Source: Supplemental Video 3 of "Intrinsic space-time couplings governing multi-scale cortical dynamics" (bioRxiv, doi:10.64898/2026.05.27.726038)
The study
The authors built a widefield microscope (conformal immersion microscopy) that images the whole dorsal cortex of awake, head-fixed mice through the intact skull, and use it to study how electrical activity is organised in space and time.

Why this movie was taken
It is an example of two-colour imaging in one mouse. Excitatory (CaMKIIα) neurons express two indicators. Left, "ASAPy (V)": voltage indicator ASAP7y, which dims on depolarisation, so -Δf/f is shown and red means more depolarised, blue more hyperpolarised (scale -5 to 5%). Right, "srGECO (Ca)": red calcium indicator; red means higher calcium, blue lower (-3 to 3%; the bar reads -Δf/f but the caption says Δf/f). Both panels show the same cortex, both hemispheres, at the same moment. Pixels are about 130 µm; signals are population averages, not single cells. Recorded at 133 frames per second (7.5 ms apart) and played at real speed; no clock or scale bar. The caption names no stimulus or drug, so this is probably spontaneous activity, but that is not stated.

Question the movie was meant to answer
How do the voltage and calcium signals compare across the cortex, in place and in time?

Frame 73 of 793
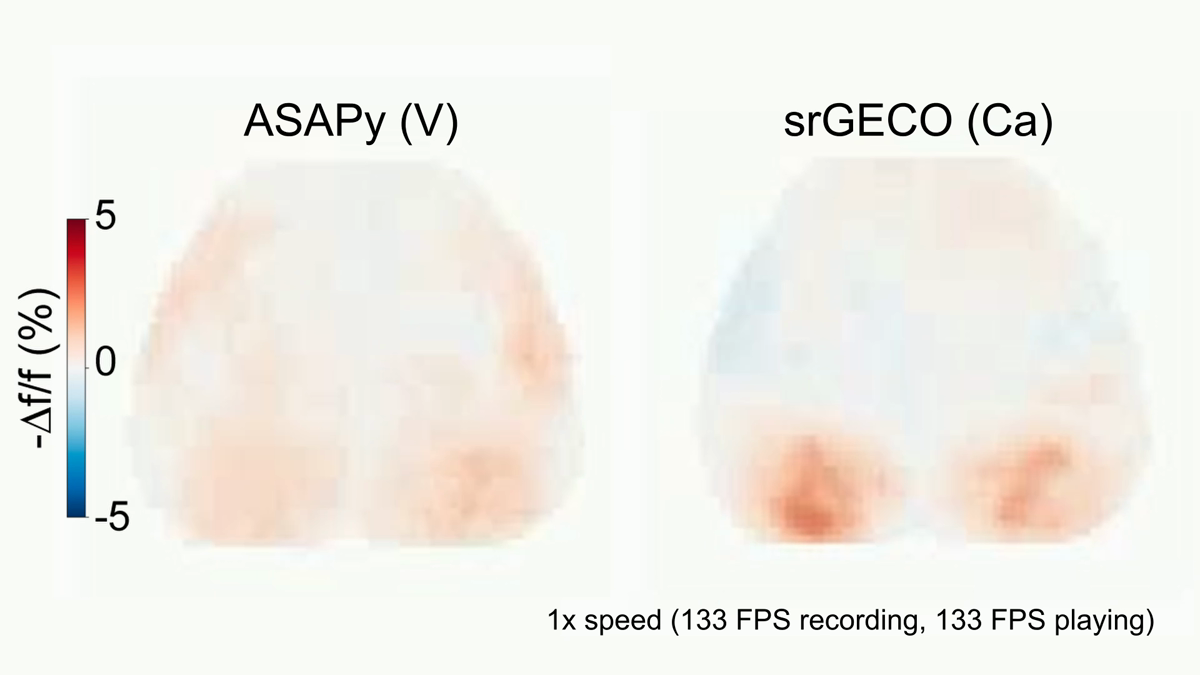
Excitatory pyramidal neurons of the mouse dorsal cortex are being read out by two reporters at once. In these cells, synaptic input shifts membrane potential within milliseconds. If enough neurons reach threshold, spikes open voltage-gated channels and calcium enters, then clears over tens to hundreds of milliseconds. ASAP7y therefore follows population depolarisation, including subthreshold input in dendrites, whereas srGECO mainly reports recent spiking, delayed and smoothed by calcium handling and the sensor's own kinetics. Callosal axons and shared thalamic and neuromodulatory input normally keep the hemispheres in step, and the comparison asks where and when depolarisation becomes calcium entry.

At this moment the posterior cortex, probably visual areas, is active on both sides: srGECO is well above baseline in two matching patches, while ASAP7y shows only mild, more diffuse depolarisation there. That fits calcium outlasting an earlier, stronger depolarisation, though one frame cannot show this, and the scales differ. The lateral margins, probably somatosensory cortex, are depolarised too, more in one hemisphere, yet calcium there is mostly near or below baseline. Those neurons may be receiving subthreshold input, or their calcium may not yet have risen; residual blood-volume signal could also contribute. Midline and frontal cortex sit near baseline.

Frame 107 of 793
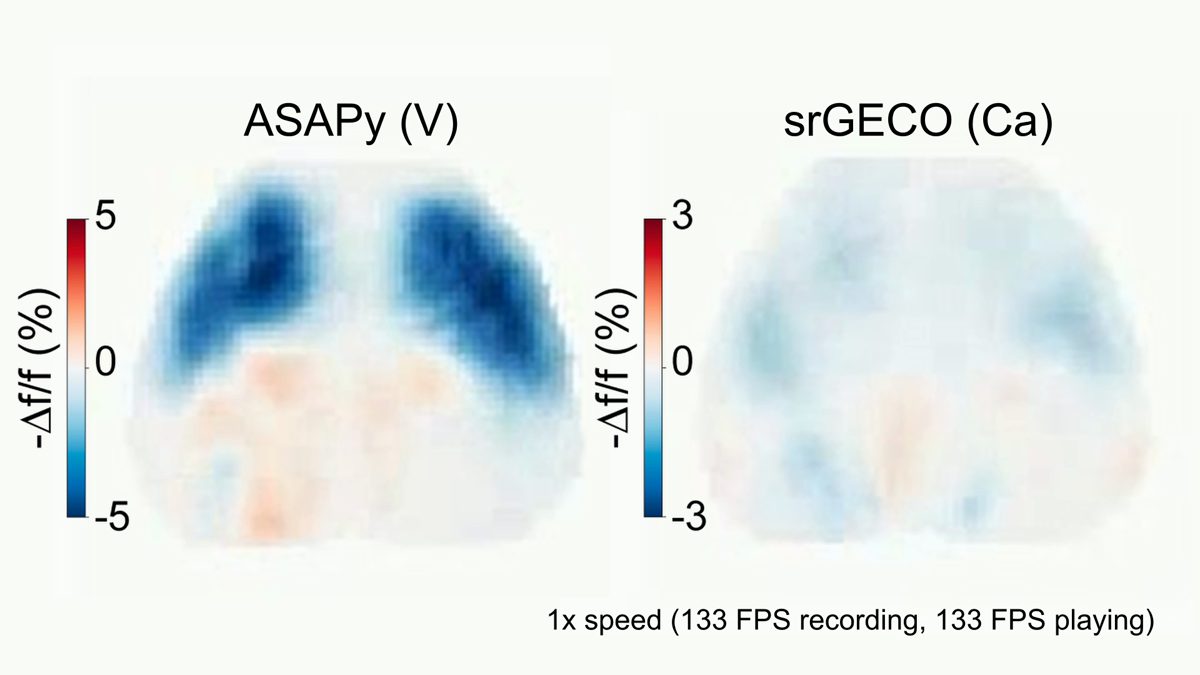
Excitatory neurons in frontal and anterolateral cortex, probably motor and anterior somatosensory areas, have dropped into deep hyperpolarisation in both hemispheres, on the second swing of an oscillation. After a long spell of mild depolarisation, ASAP7y fell modestly along this strip, to about -2%, rebounded to about +2%, and has now plunged beyond -4%, sparing the midline and posterior cortex. Growing, alternating swings suggest a resonant loop, probably thalamocortical, rather than one isolated Down state. Each movie frame probably stands for about 33 ms, not 7.5 ms, because companion movies imply a file running near 30 frames per second; the two troughs are then about 0.2 s apart.

Calcium dipped along the same strip just after the first trough and has barely moved at the second, as expected if spiking stops first and calcium then clears. Earlier, matched central calcium foci appeared two movie frames after weak paired depolarisation at the same sites. The posterior calcium patches first brightened, then faded over nearly half a second, while ASAP7y there stayed mostly within 1% of baseline; spiking masked in the averaged voltage or a blood-volume signal could explain that.

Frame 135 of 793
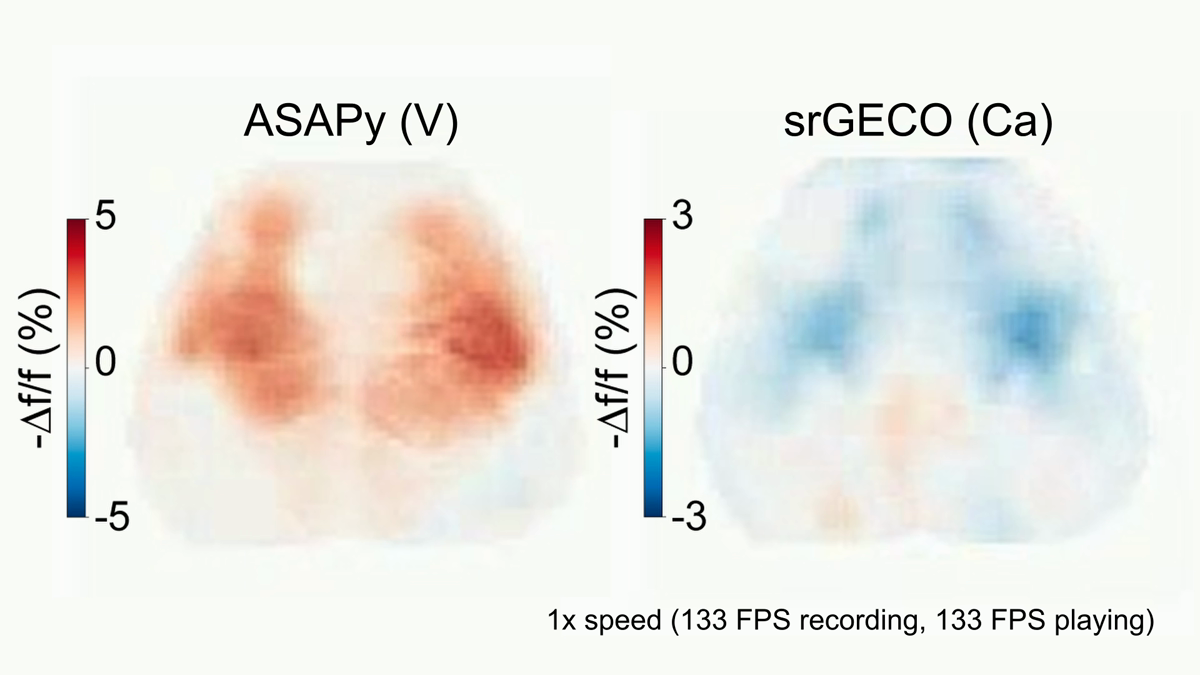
Excitatory neurons of the frontal-anterolateral strip and of the central cortex behind it, probably limb sensorimotor areas, are swinging in alternation. The strip's depolarising peaks recur irregularly, four to eight movie frames apart, roughly 0.13 to 0.27 s. Twice the strip's outer edge was already depolarised while central cortex was deeply hyperpolarised. Then both sank together, by 4% or more on each side, and have now rebounded together. Staggered thalamocortical drive probably produces the alternation, with recurrent and callosal excitation matching the two hemispheres; rhythmic whisking, licking or other movement could contribute.

Calcium follows area by area, about two movie frames behind. srGECO dipped in the strip after its trough and centrally after the central trough. The lateral foci depolarised first and then gained some of the movie's strongest calcium, and strip calcium stayed high as the voltage there was already falling. The deepest shared trough was followed by a calcium dip across the same territory, of which only a remnant persists under the present depolarisation. This is what spike-driven entry and clearance should look like, and it shows that falling spiking does register as falling calcium.

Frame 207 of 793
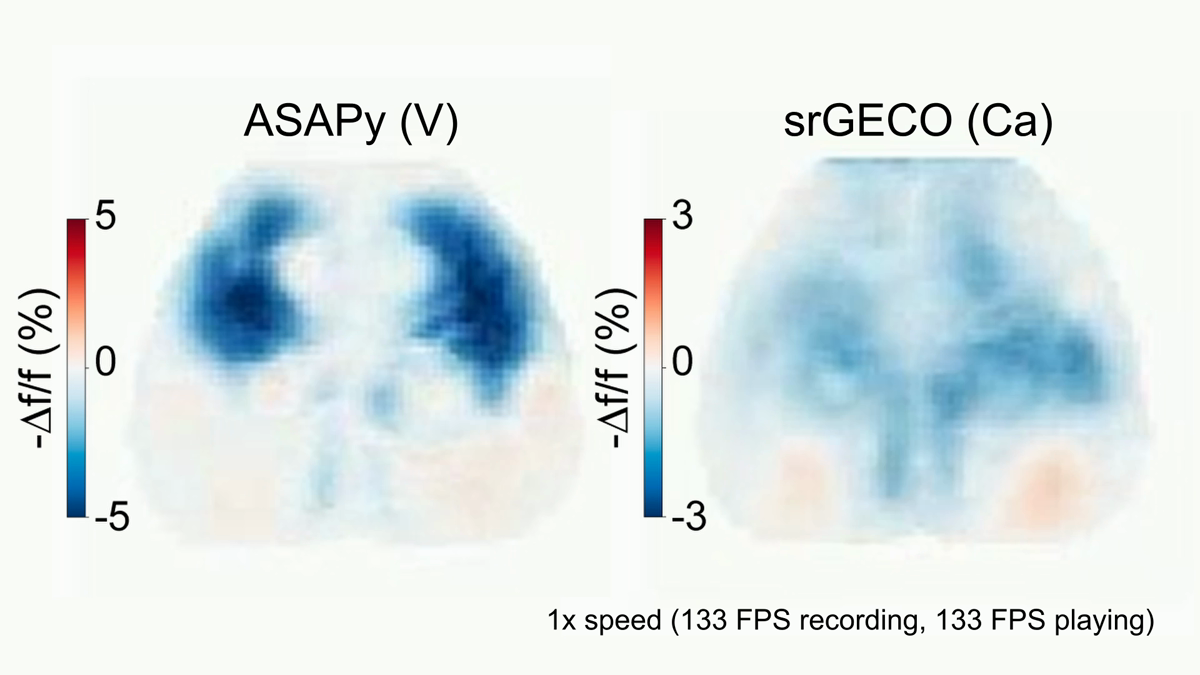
Excitatory neurons of frontal and anterolateral cortex are back in deep, bilateral hyperpolarisation, the latest step of a new burst. A separate event came earlier: central cortex, probably limb sensorimotor, hyperpolarised on both sides, more in one hemisphere, before the strip briefly followed. About a second of weak, patchy fluctuation then intervened, including a mostly one-sided dip in probable visual cortex. The present burst began from mild depolarisation: the strip fell, deeper on one side, then central cortex fell as the strip's edge recovered, and now the strip has fallen again. Thalamocortical withdrawal that reaches the two territories in turn could explain this order, though local inhibition may contribute.

After the previous interval's rebound, calcium rose in central cortex on both sides, at times stronger in one, and stayed up for about 0.3 s. The central and visual troughs were each followed or accompanied by calcium dips in the same places, deeper on the same side. Now the calcium dip is strongest in central cortex and the posterior midline, still outlining the central trough of two movie frames earlier, while the strip itself has fallen less. That is a lag more than a mismatch.

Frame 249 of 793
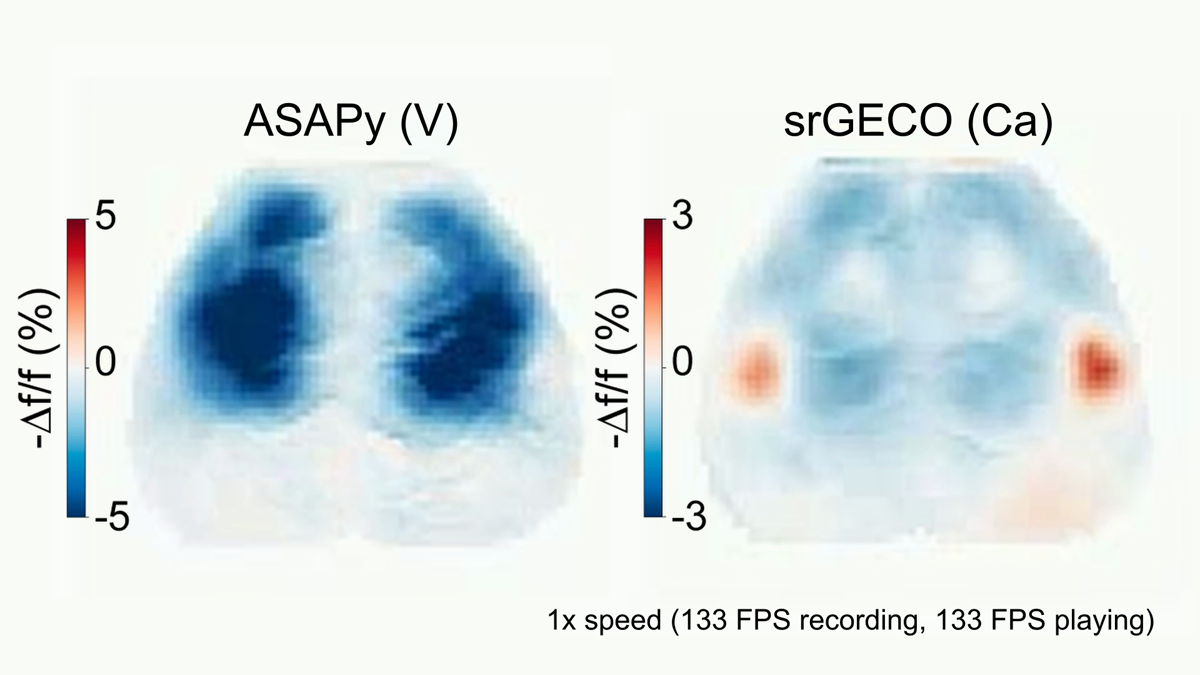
Excitatory neurons of frontal, anterolateral and central cortex have sunk together into an even deeper bilateral trough, at the end of a fast burst. After the last trough they recovered to mild depolarisation for about half a second. The strip then fell, rebounded strongly, fell again with central cortex, and depolarised once more while central cortex on one side stayed hyperpolarised. The alternations came only a few movie frames apart, so excitation is probably being lost and regained in a loop rather than withdrawn as isolated events. The one-sided central trough shows that local circuits can still set each side's response to shared drive.

Calcium rose across nearly the whole cortex during the quiet recovery, although depolarisation was mild, and stayed up for roughly 0.3 s before resolving into paired central foci. Renewed spiking may contribute, but the breadth leaves filtering or a shared blood or motion signal possible. During the burst, strip calcium dipped after its troughs. The two lateral calcium foci now present follow depolarisation at those sites in the preceding image, stronger on one side for voltage and on the other for calcium, so they are probably neuronal and late rather than unmatched.

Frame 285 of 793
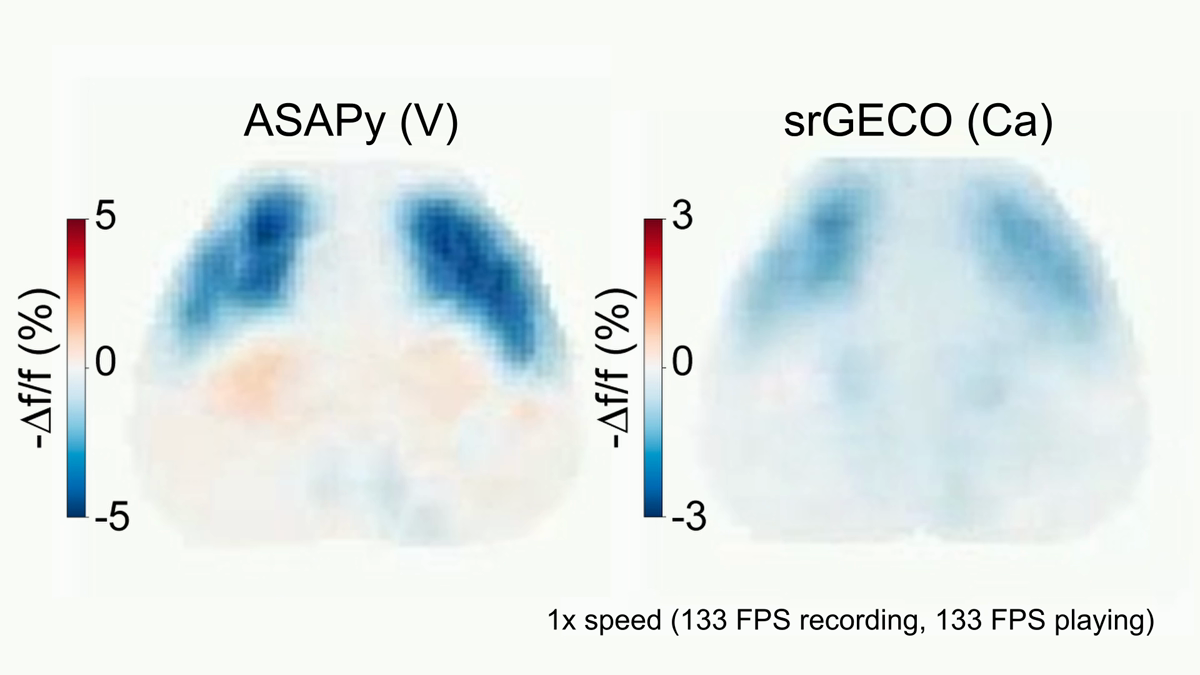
Excitatory neurons of the frontal-anterolateral strip have fallen into another trough after about 0.8 s of near-quiet. The burst did not end at its deepest point: central cortex and an oblique band of the strip recovered first, the whole strip then depolarised strongly on both sides, and it dropped once more to about -4% while central cortex stayed near baseline. Only after that did ASAP7y settle. The new trough began with a shallow dip in the same strip and has deepened there alone, with slight depolarisation behind it. Such a sharp, repeated division suggests that strip and central areas receive separately timed thalamic or local circuit drive.

Strip calcium dipped after the deepest trough, then surged after the strip's depolarisation, so that it was highest just as the voltage had reversed. A lag of about two movie frames explains this apparent opposition. Central cortex behaved less simply: paired foci of calcium followed mild depolarisation there, then grew to about 3%, among the strongest in the movie, spread to the posterior midline, and took some 0.3 s to fade with voltage near baseline. Rebound spiking, filtering or non-neuronal signal could contribute to that late surge.

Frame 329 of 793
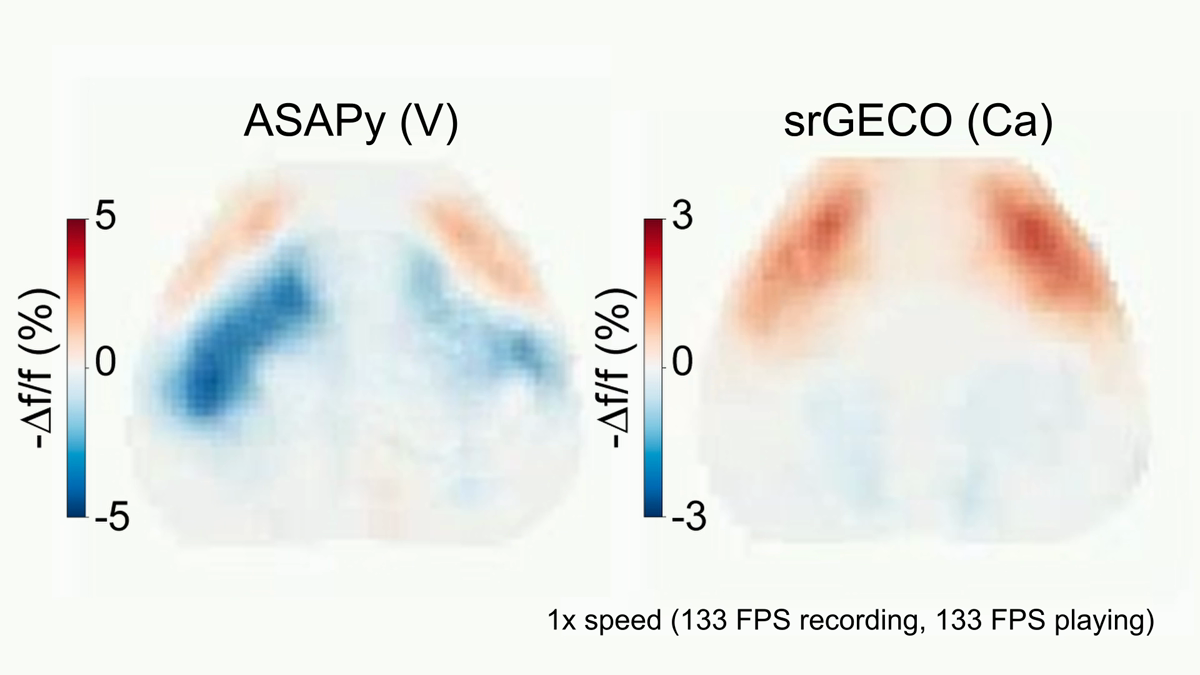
Excitatory neurons of the anterolateral strip have entered a regular oscillation in both hemispheres. ASAP7y peaks of 2 to 3% and troughs of similar size alternated about every eight movie frames for five cycles, roughly 0.27 s each or near 4 Hz, before quickening slightly. In other awake mice, voltage imaging found 5 Hz bouts in visual and retrosplenial cortex but not in motor or barrel areas [PMC12894671], so this frontal rhythm probably involves a different loop. Its engine could be thalamocortical, with recurrent excitation and inhibition setting the period; licking or whisking may pace it. Now the band just behind the strip is hyperpolarised, more in one hemisphere, while the strip stays weakly depolarised. The same order preceded one earlier trough, so activity may sometimes spread forward and outward, or drive may arrive staggered.

Calcium oscillated with it, always one step behind: srGECO peaked in the strip about two movie frames after each voltage peak and dipped after each trough. This is the clearest evidence that depolarisation here includes spiking, which lets calcium in, and that each trough silences it long enough for calcium to clear. The strip's present calcium peak with fading voltage is that same lag.

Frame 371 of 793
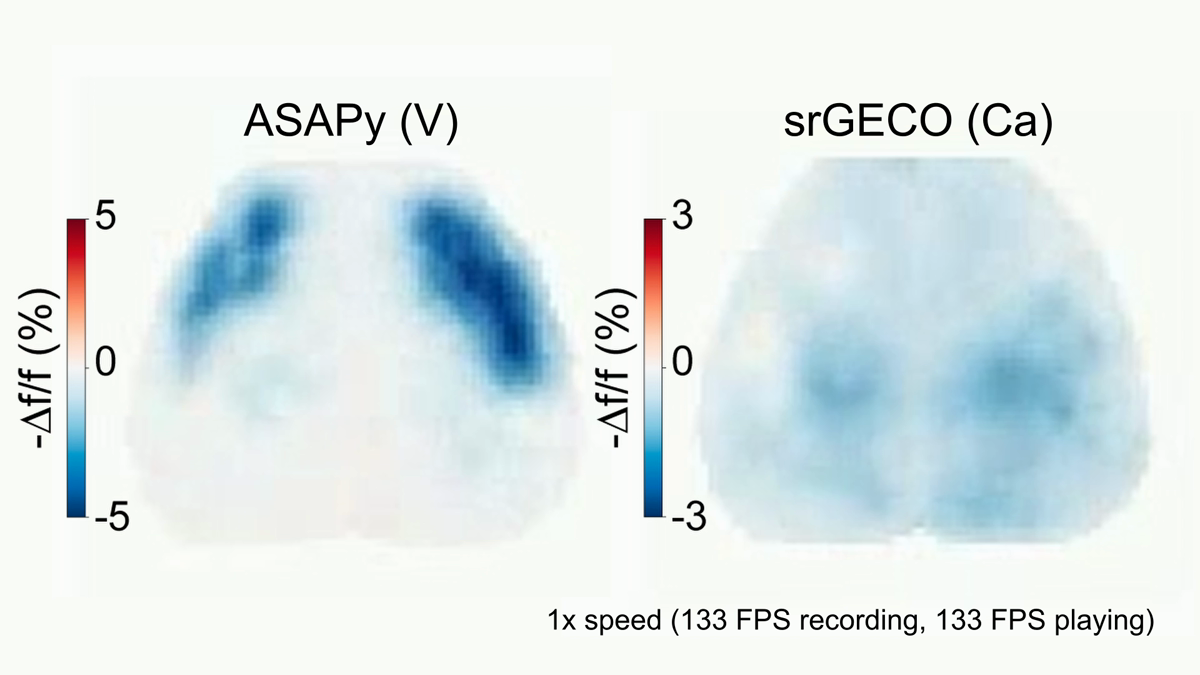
Excitatory neurons of the anterolateral strip carried their oscillation on for several more cycles, with shrinking swings, until a sudden deep trough now. ASAP7y reversed from a trough beyond -3.5% to strong depolarisation, then through weaker dips and peaks of about 1%, to almost nothing for a few tenths of a second. The loop probably lost drive or its cells fell out of step. A weak dip then appeared along the strip in one hemisphere only, both sides became mildly depolarised again, and both have now plunged, deeper on that same side. Since the other side was deeper in an earlier event, unequal indicator expression is unlikely to explain this; local or callosal input probably tunes a shared thalamic drive.

Strip calcium kept following the voltage by about two movie frames, down to the small late cycles, and a compact lateral focus gained calcium after depolarising in one hemisphere. Behind the strip, however, calcium sank slowly across central and posterior cortex over about 0.3 s with almost no voltage counterpart. That slow, broad fall is hard to attribute to these voltage swings, so filtering, blood volume or motion is a serious alternative there.

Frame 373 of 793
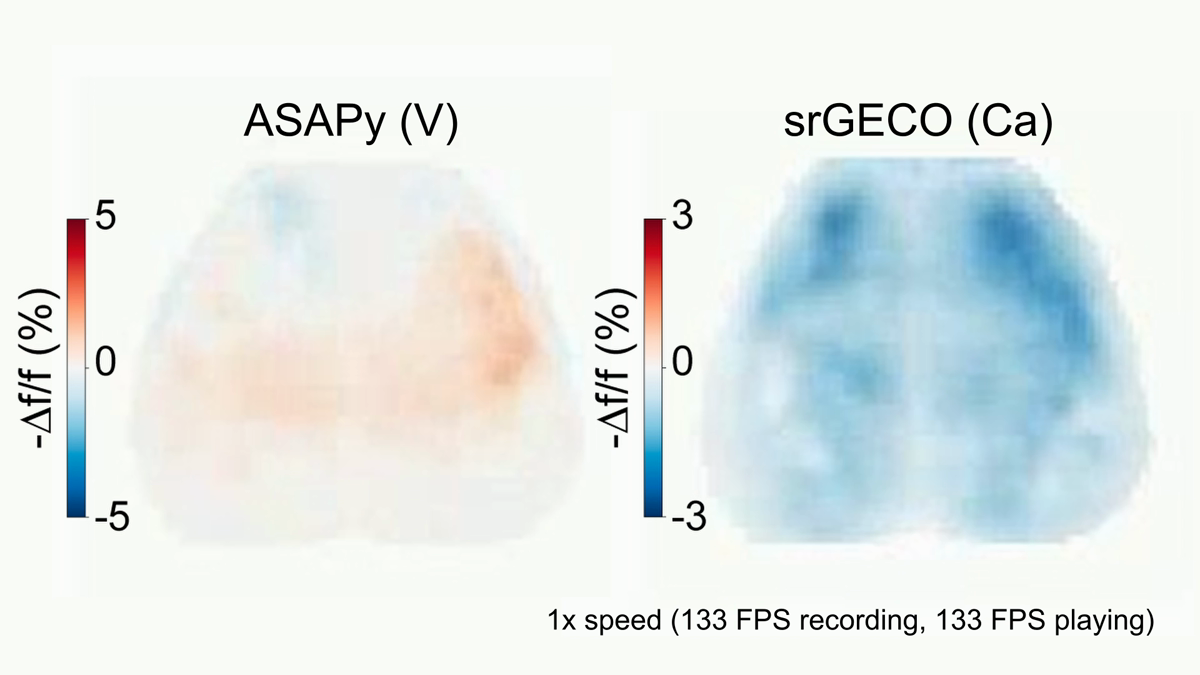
Excitatory neurons of the anterolateral strip have left their deep trough, and the hemisphere that fell first and deepest is the more depolarised now. ASAP7y reports mild depolarisation along most of that strip, strongest toward its posterior-lateral end, and across central cortex on both sides. The opposite strip is only near baseline, with a little hyperpolarisation left frontally. Returning thalamic drive, helped by rebound from hyperpolarisation, could restart one side before callosal or local input brings in the other.

srGECO now dips along both strips, closely copying the shape of the voltage trough just ended, deeper on the same side. Calcium again follows voltage with a lag, probably because spiking fell during the trough and calcium then cleared. The central and posterior calcium that was already low has not recovered.

This reversal takes two movie frames, probably about 65 ms, which is a plausible speed for cortical excitation returning after a pause.

